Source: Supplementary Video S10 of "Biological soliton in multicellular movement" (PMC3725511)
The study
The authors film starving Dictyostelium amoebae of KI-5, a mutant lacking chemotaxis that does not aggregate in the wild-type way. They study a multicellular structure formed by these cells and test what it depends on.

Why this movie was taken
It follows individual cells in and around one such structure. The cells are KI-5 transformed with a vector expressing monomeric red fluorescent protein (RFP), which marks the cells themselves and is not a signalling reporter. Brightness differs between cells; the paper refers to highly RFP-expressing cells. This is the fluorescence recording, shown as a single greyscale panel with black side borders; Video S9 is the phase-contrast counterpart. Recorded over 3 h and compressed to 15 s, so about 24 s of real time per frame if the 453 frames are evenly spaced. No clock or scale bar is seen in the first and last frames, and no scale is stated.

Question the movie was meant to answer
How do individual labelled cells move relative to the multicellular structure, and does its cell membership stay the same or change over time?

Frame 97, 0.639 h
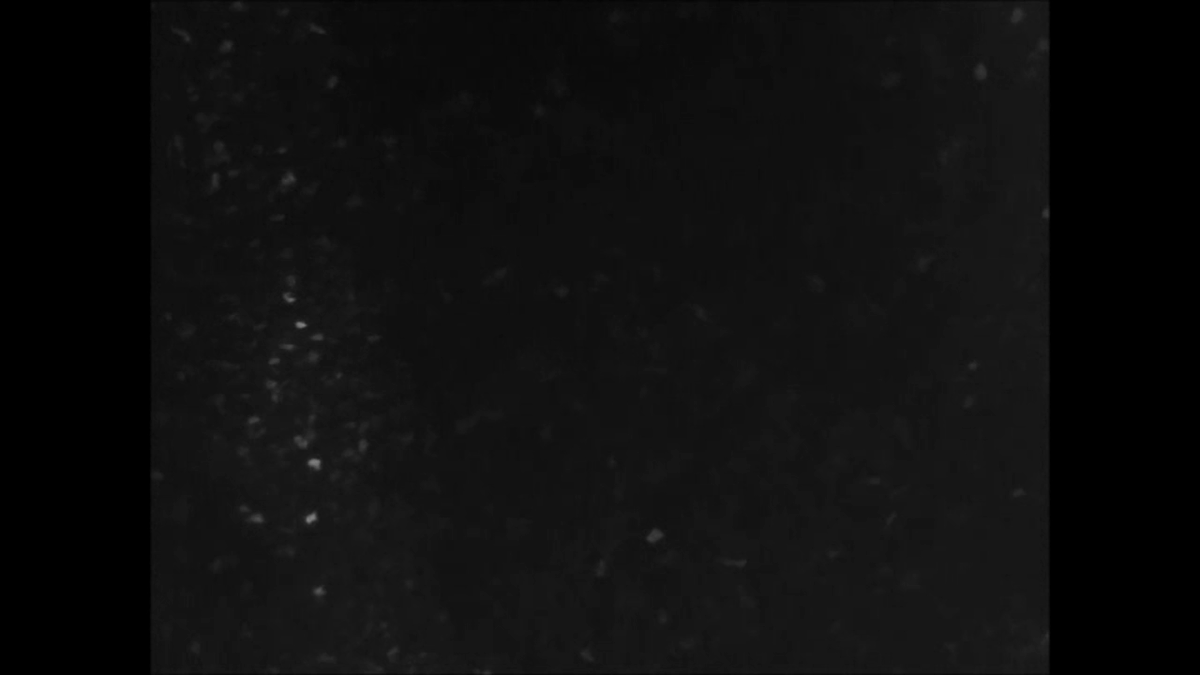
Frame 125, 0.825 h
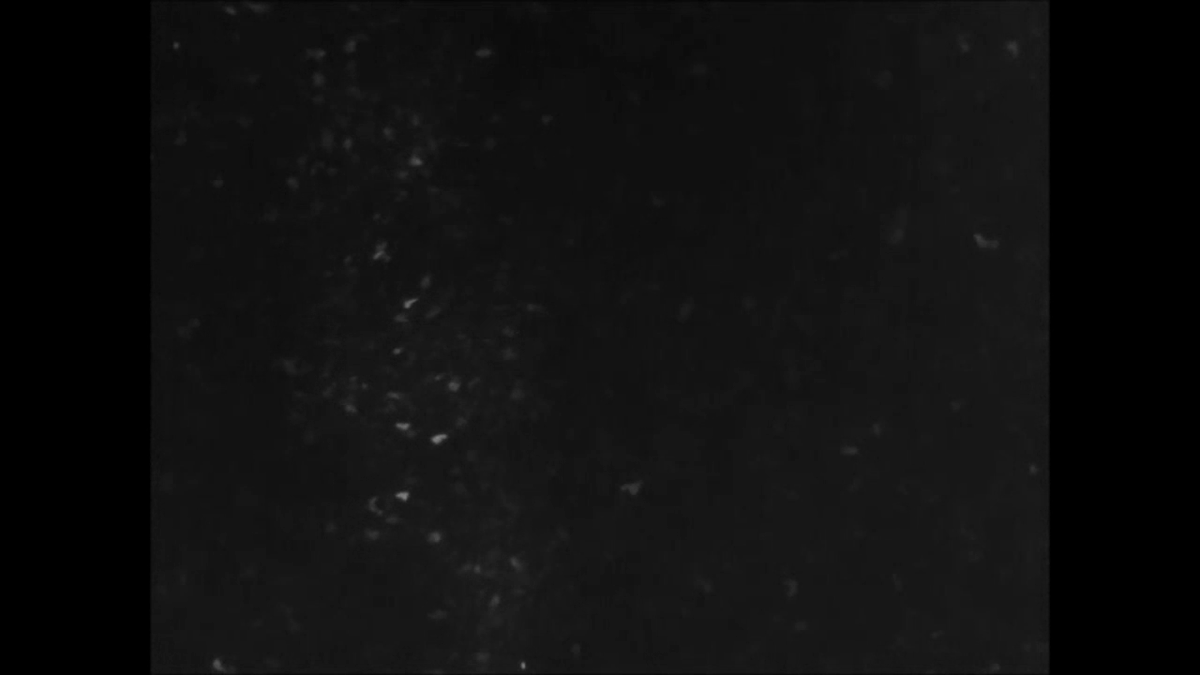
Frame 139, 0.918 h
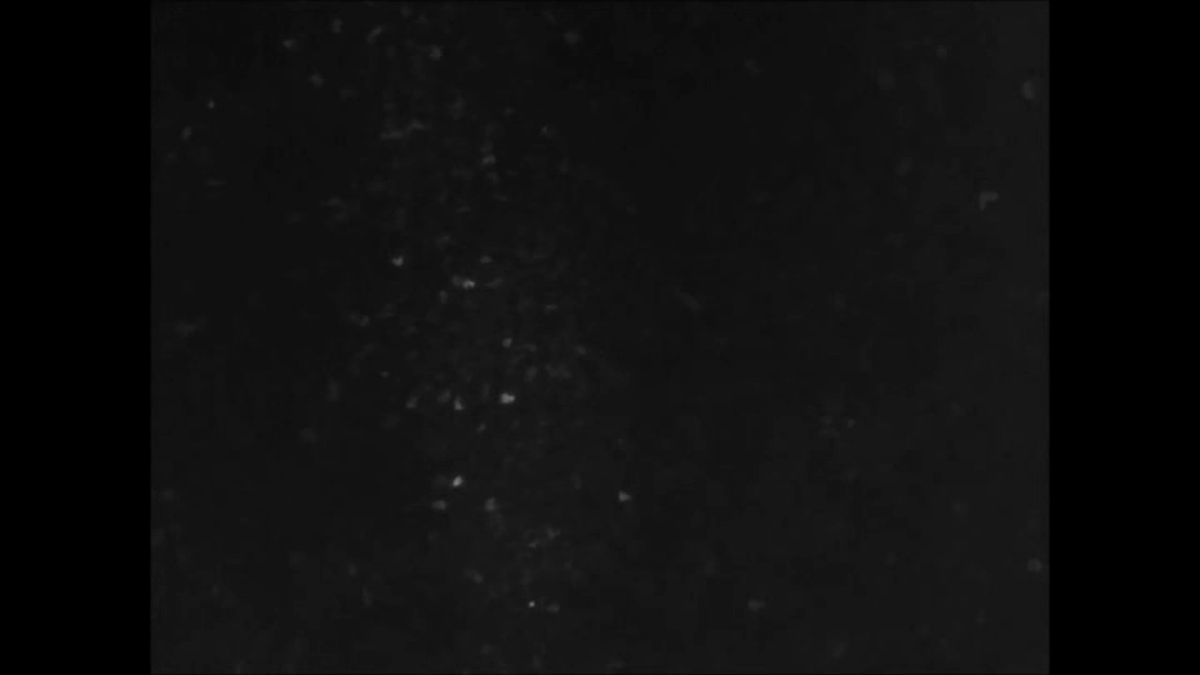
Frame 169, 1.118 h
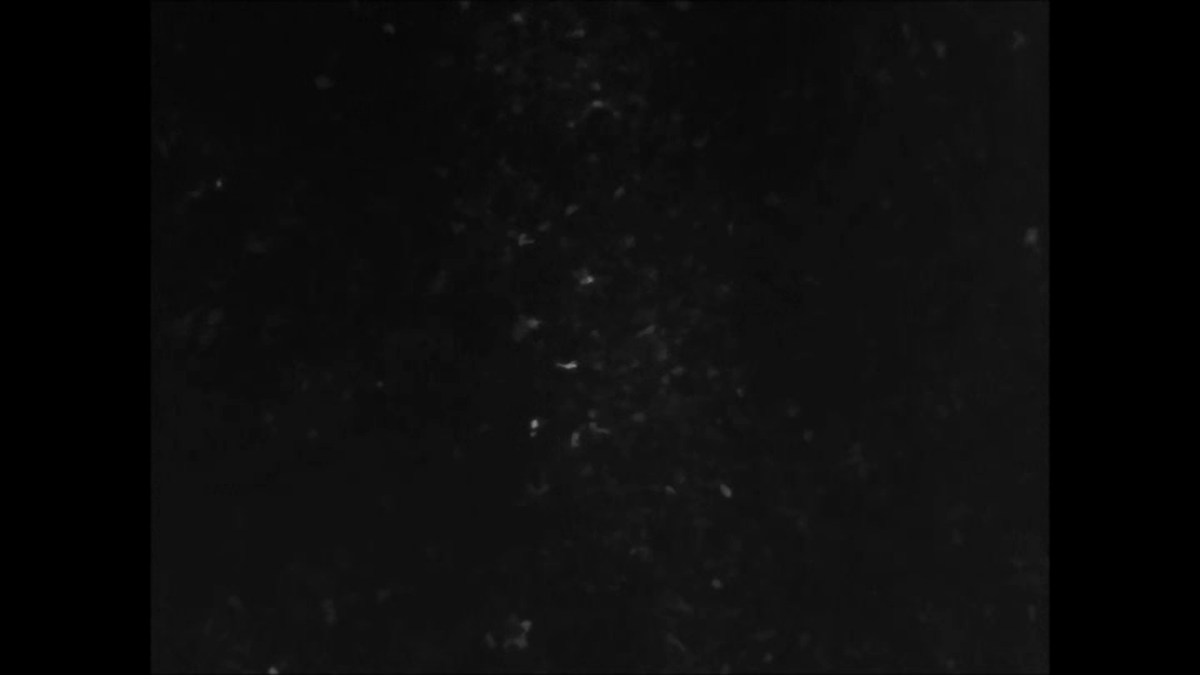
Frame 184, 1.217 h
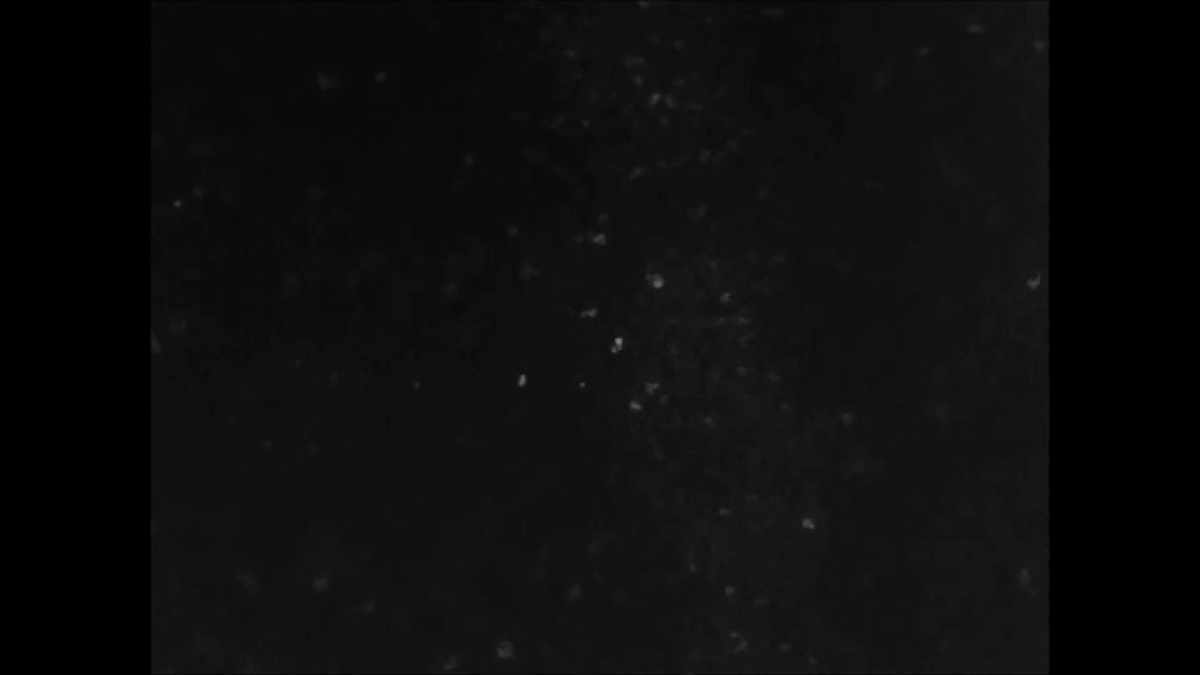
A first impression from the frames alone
Same cells, two motility regimes: shed members become nearly pinned at the drop site for the rest of the movie. Linking the contact sheets suggests that the later 'brightest mid-field cell' and 'compact bright cell' are the two leavers of the second band. The notes never join these tracks explicitly. As band members each crosses roughly a quarter to a third of the field width in about half an hour. After leaving, each stays within about a tenth of the field width for roughly 1.5-1.8 h, still changing shape and making short reversing runs. This makes each cell its own control: leaving the band changes persistence far more than the ability to protrude. Loss of aligned contact is the inferred cause; trapping in unlabelled clusters is an alternative.

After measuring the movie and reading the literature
Cells left behind a moving band wander randomly
Two amoebae that travelled almost straight inside a moving band fell out of its rear and then wandered close to where they dropped for over an hour and a half, one of them at nearly unchanged speed, as the paper already says left-behind cells do.

The first reader saw two bright amoebae ride a moving band, drop out and stay near the drop site. What this movie cannot test is the proposed cause, loss of aligned contact: neighbours are unlabelled. And in Video S13 most of six short candidate leavers stayed directed, so I claim no general rule.

The observation itself holds in two of two named cells. The file repeats images, so true sampling is about one frame per minute. The compact cell links cleanly; the mid-field cell is easily confused at its exit, but close-ups, the source figure and a second, unanchored linker agree. Inside the band both move almost straight, with directness 0.92 and 0.81 and ballistic displacement. Over the 110 and 102 minutes after exit it is 0.09 and 0.10; in matched ten-step windows the drop is also clear, though the mid cell's ranges overlap. Speed changes less, 9.3 to 5.9 and 11.4 to 10.3 px/min. One cell covers 7% of the field width, the other up to 17%, more than claimed. Both slow late. They lost direction before motility.

Four of five automatically found leavers, including these two, lose directness once clear of the band's rear; one does not in its single window, and one of the four also rests on a single window. Background cells behind the band have median directness near 0.33, against 0.94 inside. The leavers thus look like the background, rather than pinned. A walk built from their own steps and turns predicts a somewhat larger range, with one-sided P of about 0.02-0.06, and displacement flattens beyond about eight minutes. Weak caging by unlabelled neighbours is possible: overlays place the cells in or beside phase-bright outlines, but the texture reshuffles within minutes, and cells that stay in view are selected.

The source paper already states the result: left-behind cells 'reverted to random motion', and Fig. 3b's arrowhead marks the same mid-field cell up to 90 minutes. Fig. 4, Fig. 5 and the supplement add no motility measure for such cells. PMC7213982, in the same mutant line, plots squared displacement inside the band, before entry and after leaving, finding persistent motion inside and a persistent random walk outside at slightly lower speed, and attributes order to contact following locomotion. The finding is real and ordinary. New here are only numbers for two cells, a longer follow-up, and an unproven hint of confinement.

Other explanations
1. Caging in unlabelled clusters, as an added contribution (about 25%). For: subdiffusion at lags of 8-40 min in 2 of 2 cells and in 14 trackable background tracks at 12-30 min; S9 overlays show both cells in or beside phase-bright outlines in many frames. Against: the image texture decorrelates fast (S9 correlation 0.39-0.49 after 1 min, 0.14-0.26 after about 5 min), though this does not rule out a cluster that moves; the null test is marginal; cells that stay in view are selected.
2. Identity swap (under 5%). Occurred in my first linking of the mid cell; resolved by close-ups, Fig. 3b and a second linker.
3. Loss of motility or light damage (about 20% for late slowing, under 5% for the main switch). For: both cells slow and dim late. Against: soon after exit the mid cell is as fast as in the band (14.1 vs 11.4 px/min) and the compact cell nearly so (8.2 vs 9.3); S9 decorrelates similarly to the end.
4. Drift or repeated frames. Repeats were removed; drift cannot make cells move and stay in the same field at once.

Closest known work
Nearest: PMC3725511 (source; opened): same movie, one of the same two cells, stated in words as reverting to random motion.
PMC7213982 (Hayakawa et al., eLife 2020; relevant passages opened; its figures were not viewed): same mutant line (KI cells). It plots MSD inside the band, before entry and after leaving: proportional to t squared inside, random beyond about 100 s outside; speeds 0.38 in and 0.30 um/s out; order attributed to contact following locomotion. Differs: 35 pooled bead-tracked trajectories; no subdiffusion mentioned in the passages read.
PMC13710842 (Nat Commun 2026; passages opened): bands through a disordered gas of randomly migrating KI cells, recruiting in front and releasing behind.
LEFT AS NEW: numbers for these two cells, longer follow-up (over 100 min), and an unestablished hint of confinement at long lags. Searches for confinement found nothing closer.

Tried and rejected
Greedy linking of the mid cell (jumped cells). Unanchored path optimisation (swapped to a dimmer neighbour). Brightness-only back-linking (merged with the compact cell). A third bright cell, dropped because its link was uncertain. A strict pinning claim (marginal against a matched random-walk null). An earlier reading that two of three further leavers 'stayed directed' behind the band: that whole-track average included minutes spent at the band's rear edge; by position, one of these two drops to 0.27 and only one stays at 0.83, each on a single window.

